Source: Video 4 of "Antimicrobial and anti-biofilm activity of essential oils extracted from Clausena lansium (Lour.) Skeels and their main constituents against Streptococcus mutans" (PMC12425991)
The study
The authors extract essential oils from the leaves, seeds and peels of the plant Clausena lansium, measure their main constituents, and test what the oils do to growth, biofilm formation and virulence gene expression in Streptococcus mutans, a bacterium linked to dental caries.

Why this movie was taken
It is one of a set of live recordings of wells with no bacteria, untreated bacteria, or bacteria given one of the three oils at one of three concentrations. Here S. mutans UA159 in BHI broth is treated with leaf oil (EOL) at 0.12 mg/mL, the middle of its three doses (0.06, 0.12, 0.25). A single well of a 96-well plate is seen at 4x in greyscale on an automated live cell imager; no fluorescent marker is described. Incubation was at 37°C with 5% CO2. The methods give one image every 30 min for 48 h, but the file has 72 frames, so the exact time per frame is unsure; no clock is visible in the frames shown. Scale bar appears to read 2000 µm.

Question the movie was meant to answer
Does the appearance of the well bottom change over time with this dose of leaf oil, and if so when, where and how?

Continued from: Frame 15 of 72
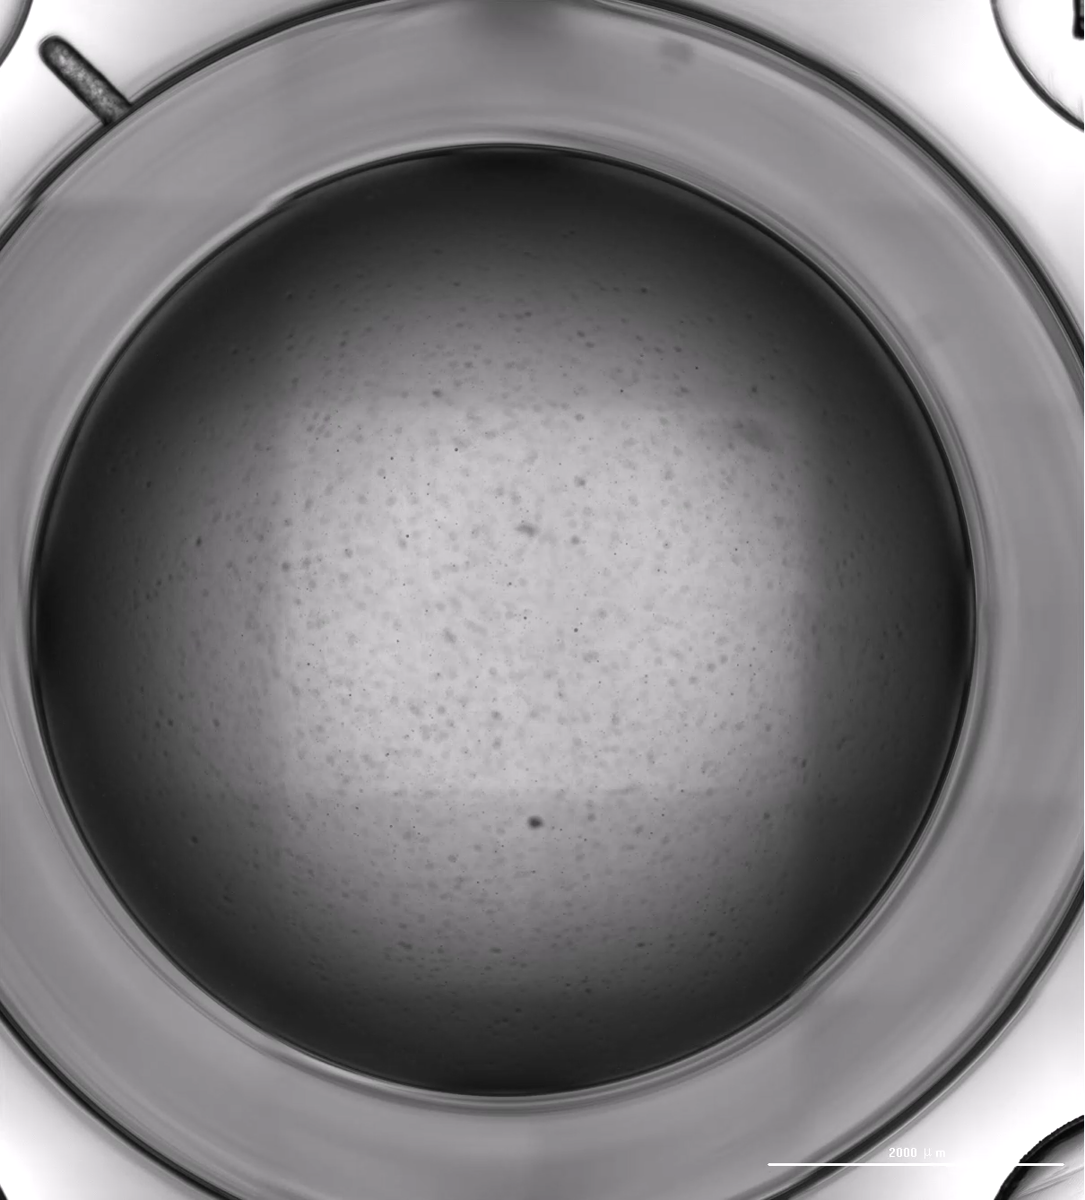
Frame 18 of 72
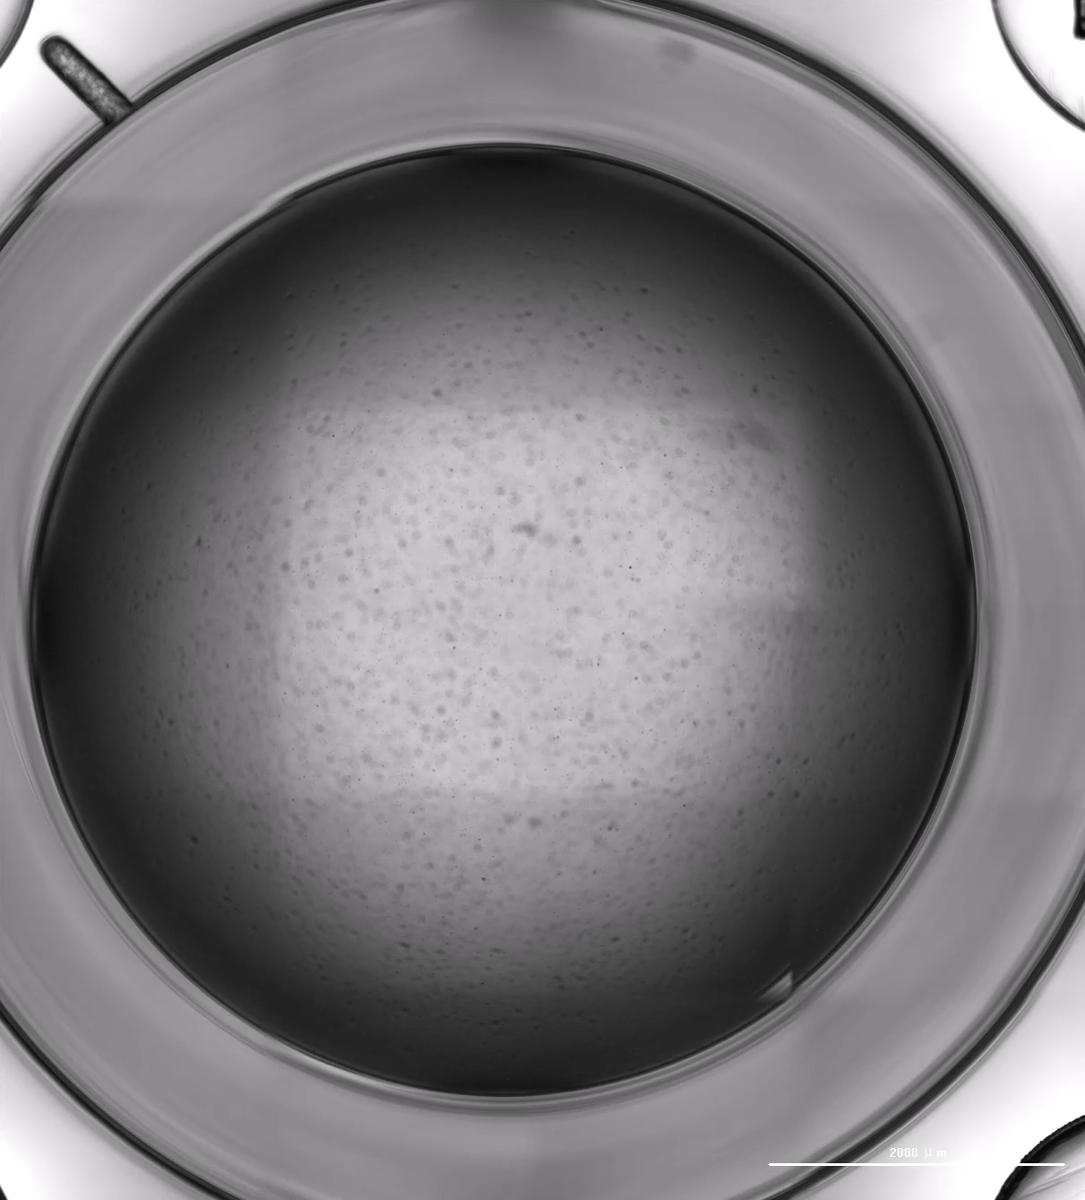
The population has not begun dense growth on the floor. At roughly 8.5-11.5 h the centre still transmits light well, whereas the untreated well of the same series has turned almost black with cells by this frame. Suppression by the leaf oil is therefore well supported, although a thin suspension would scatter little light at 4x.

The soft specks keep their places and width, and only a few new ones appear, but they go on darkening by roughly a sixth. They are thus still accumulating material, slowly, without spreading: cells or oil joining existing clumps would do this, as would a few rounds of division inside them. None merges with a neighbour. The sharp specks are still reshuffled each time and are fewer than a few hours ago, so the loose pool may be feeding the stationary one.

The dark body fades again only in the last frame, as a tile shift appears near the rim, supporting an imaging cause rather than dispersal.

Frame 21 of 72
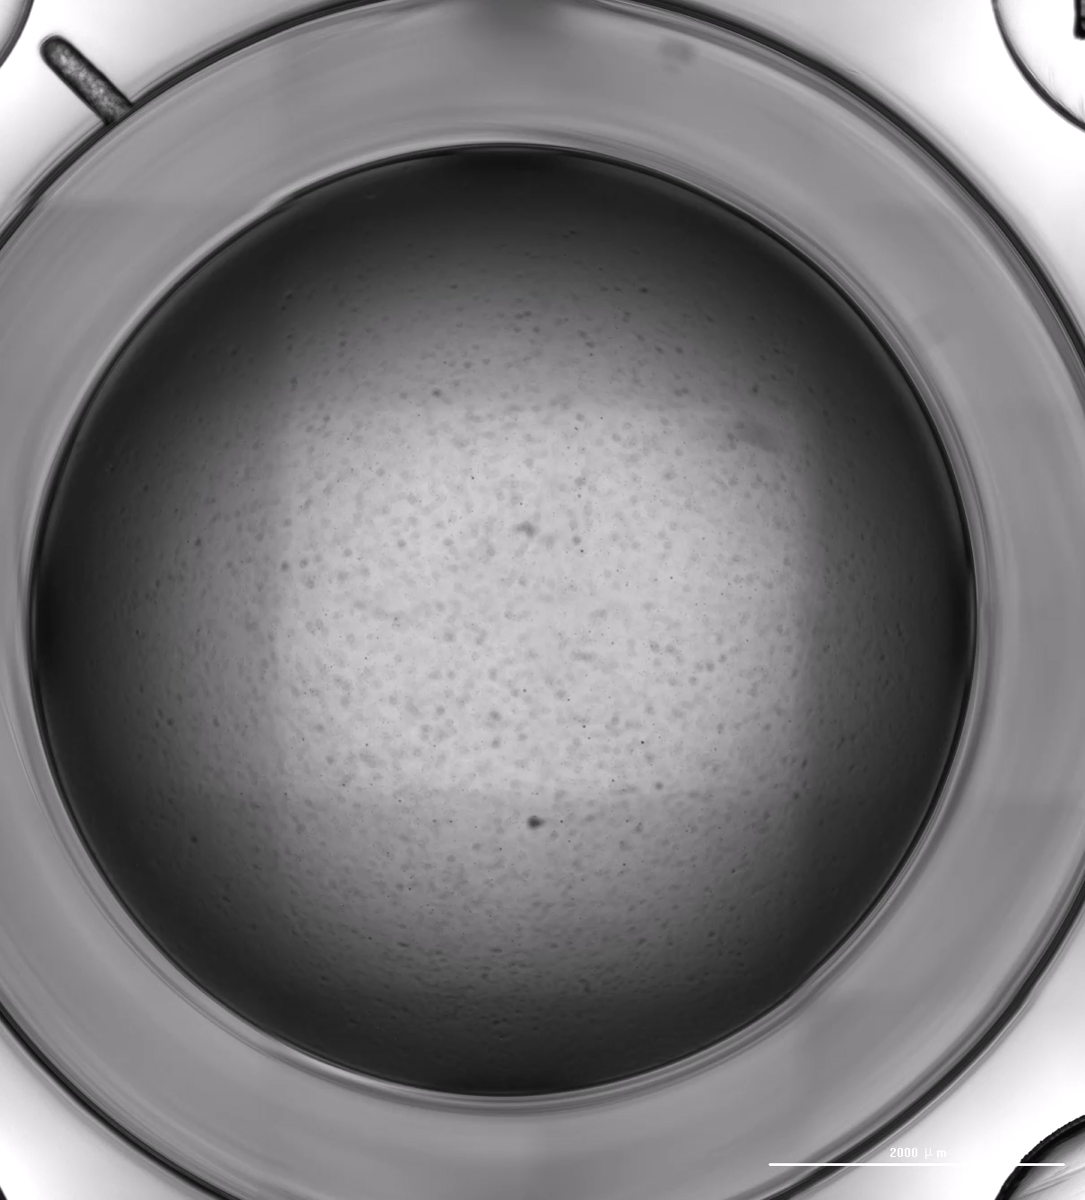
The population still shows no dense growth or film at roughly 10-13.5 h. The centre transmits light as before, while the soft specks stay in the same places and continue to darken slowly, without widening or joining. Material is therefore still being added to them rather than dispersed, but a clump of actively dividing cocci would be expected to widen as well. Slow or arrested division under the oil fits, and a film of single cells could escape detection at 4x.

Toward the margin many soft specks look stretched along the rim, as objects near the broth surface or seen through its curve might. They may thus hang at another depth than the floor, for example where oil collects, instead of being glued to the plastic. Lid condensation is a poor explanation, because wells of the series without bacteria, or with twice this oil dose, show no such specks; they seem to need both oil and cells that were not killed outright.

The sharp specks still rearrange and keep thinning out. The dark body is back unchanged, confirming that its fading was not dispersal.

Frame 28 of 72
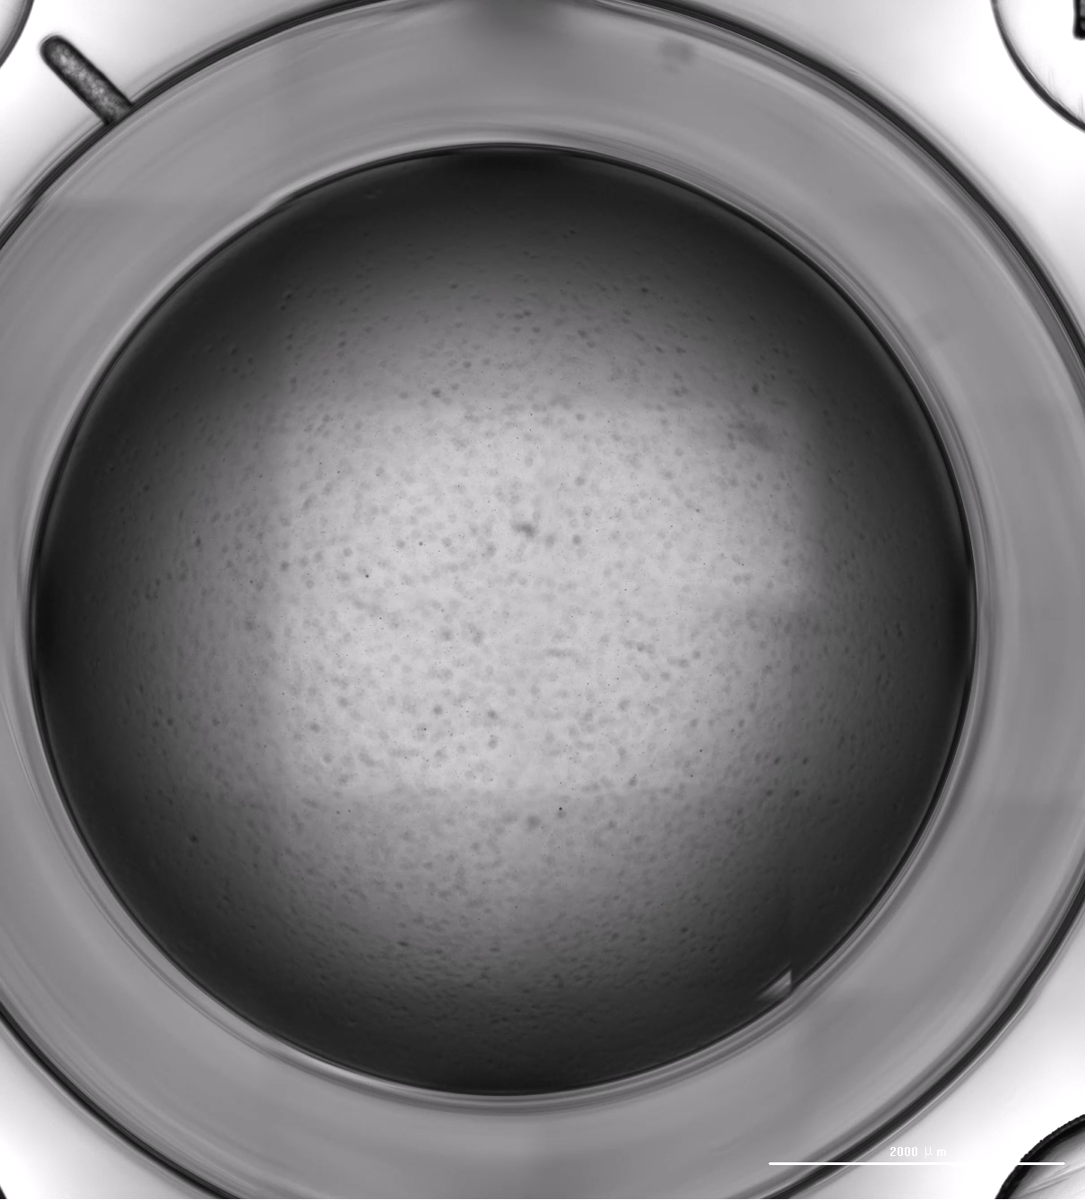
The population still shows no dense growth or film at roughly 13.5-18 h: the central floor transmits light as before, and no carpet of settled cells or joined microcolonies has appeared. In rich broth at 37°C, the untreated well of the same series went dark many hours earlier and stays so. A clear floor therefore makes suppression by the leaf oil much more plausible than a long lag alone. Membrane damage is a likely route: in *Staphylococcus aureus*, leaf oil of this plant altered membrane permeability and disturbed binary fission [PMC10957740]. An even, thin layer of cells could still be hidden.

The soft specks keep their places and width without fusing. They darken a little more and then begin to level off, so whatever was gathering in them is nearly complete; they give no evidence of spreading colonies. The sharp specks remain loose. The dark body fades twice, each time with a tile shift, and returned after the first, so this again is not dispersal.

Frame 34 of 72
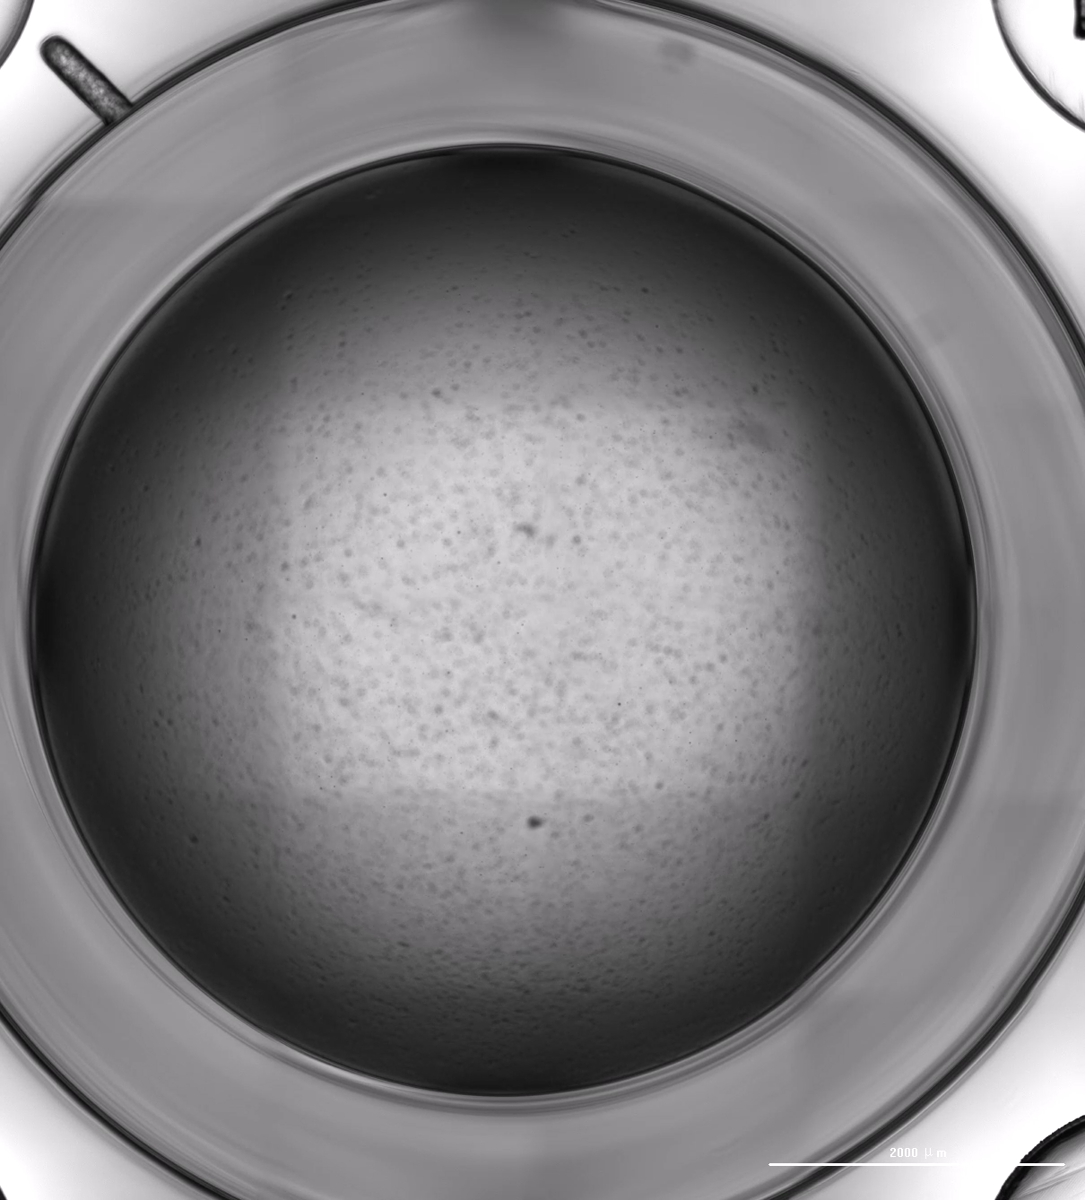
The population still builds no visible film or spreading microcolonies at roughly 16.5-22 h. The central floor stays about as clear as before, and the soft specks keep their arrangement without widening or joining; their darkening has now almost stopped. The untreated well of the same series, by contrast, is opaque throughout this age, so the broth can support dense growth and the leaf oil is the likely reason it does not here. Whether the cells are dead, arrested or growing too thinly to see cannot be told without viable counts.

The sharp specks are still replaced between frames and are becoming fewer. They do not gather into a layer on the floor, so this loose material gives no sign of cells being recruited into a film. The dark body is back at once at its old place and then stays unchanged, which confirms that its latest fading was an imaging effect rather than lysis or dispersal.

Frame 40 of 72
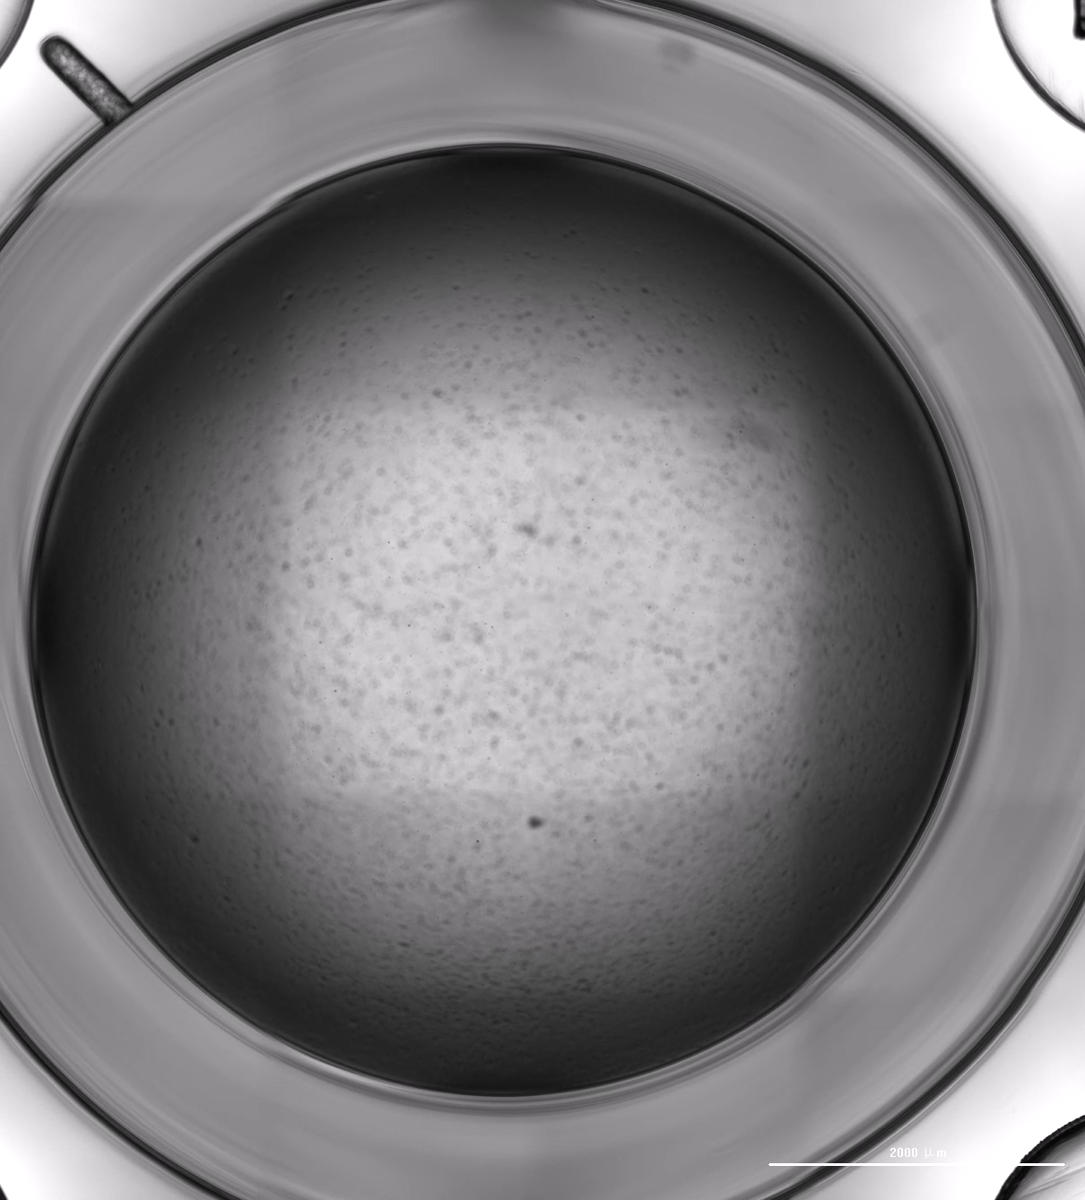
The population still shows no visible growth or attachment at roughly 19.5-26 h: the central floor remains about as clear as before, with no film, spreading microcolonies or settled carpet. The soft specks keep their places and width without joining, and their darkness is steady. Colonies that kept dividing for this long should have thickened or widened, so these specks are probably not actively growing bacteria. Inert clumps of cells and oil fit best, since wells without bacteria do not form them.

The sharp specks are still rearranged from frame to frame and continue to thin out, so the loose material is not becoming an anchored layer. Lasting suppression by the leaf oil fits this better than a simple delay, but a thin layer of living or arrested cells could go unseen. The dark body fades with another tile shift and then returns, so this is again an imaging effect.

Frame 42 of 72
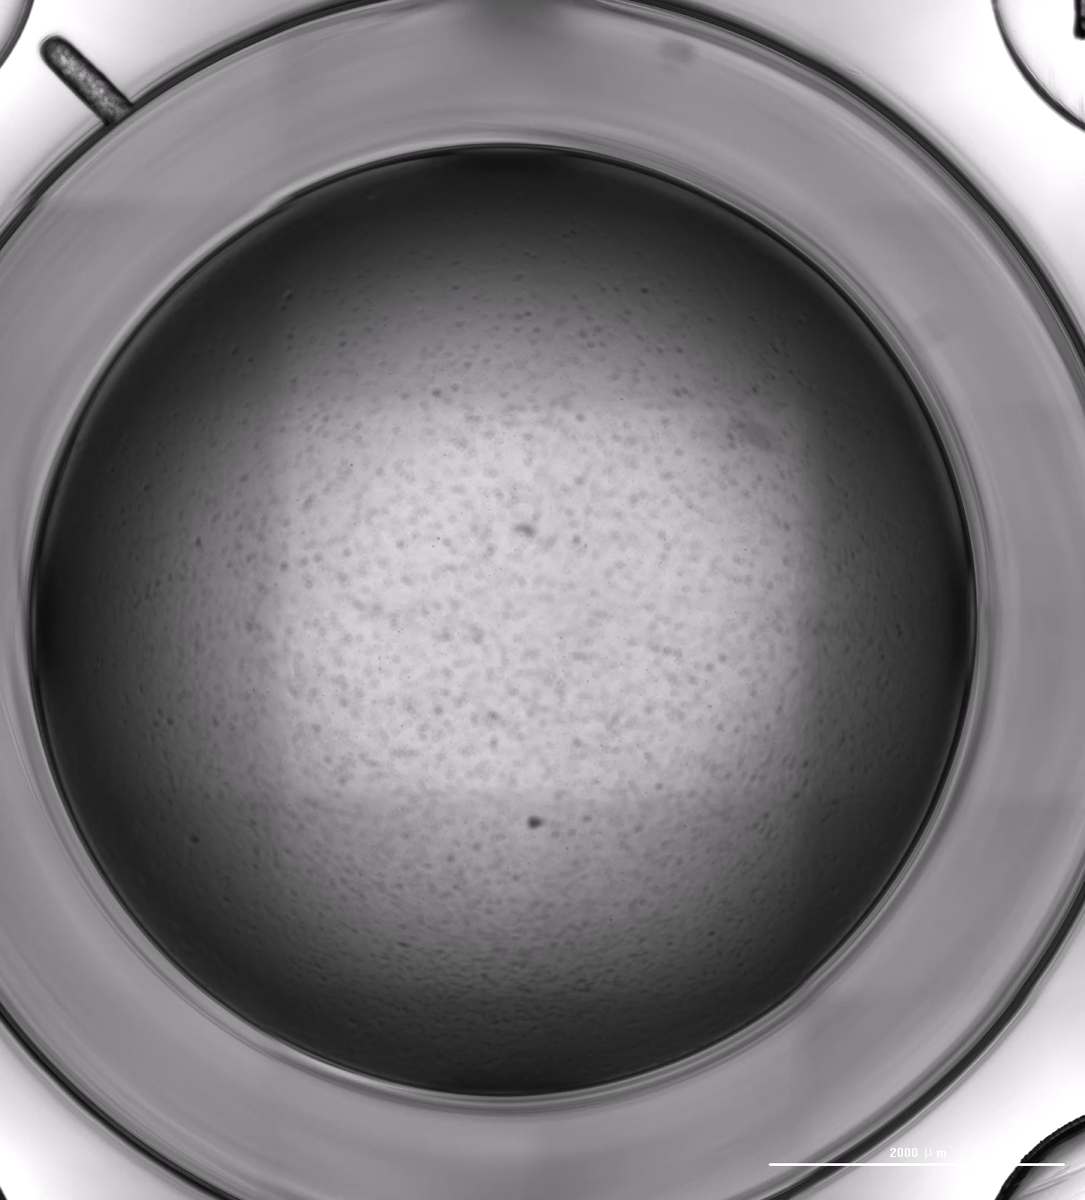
The population again shows no visible growth or attachment at roughly 20.5-27.5 h: the central floor stays about as clear, and no film, microcolony or settled carpet has appeared. The soft specks keep their arrangement without enlarging or joining, while the few sharp specks are replaced from frame to frame, so no loose material is seen becoming anchored. The dark body fades for one frame with a tile shift near the rim and then returns, which is again an imaging effect.

This steadiness extends the case for suppression by the leaf oil but does not say how it works. Killed cells, or arrested cells that remain alive, would leave the floor looking the same. Exhausted broth is an unlikely cause, because untreated cells in the same series reach opacity. Survivors, if any, show no regrowth so far, as might be expected if the oil evaporated or lost activity.

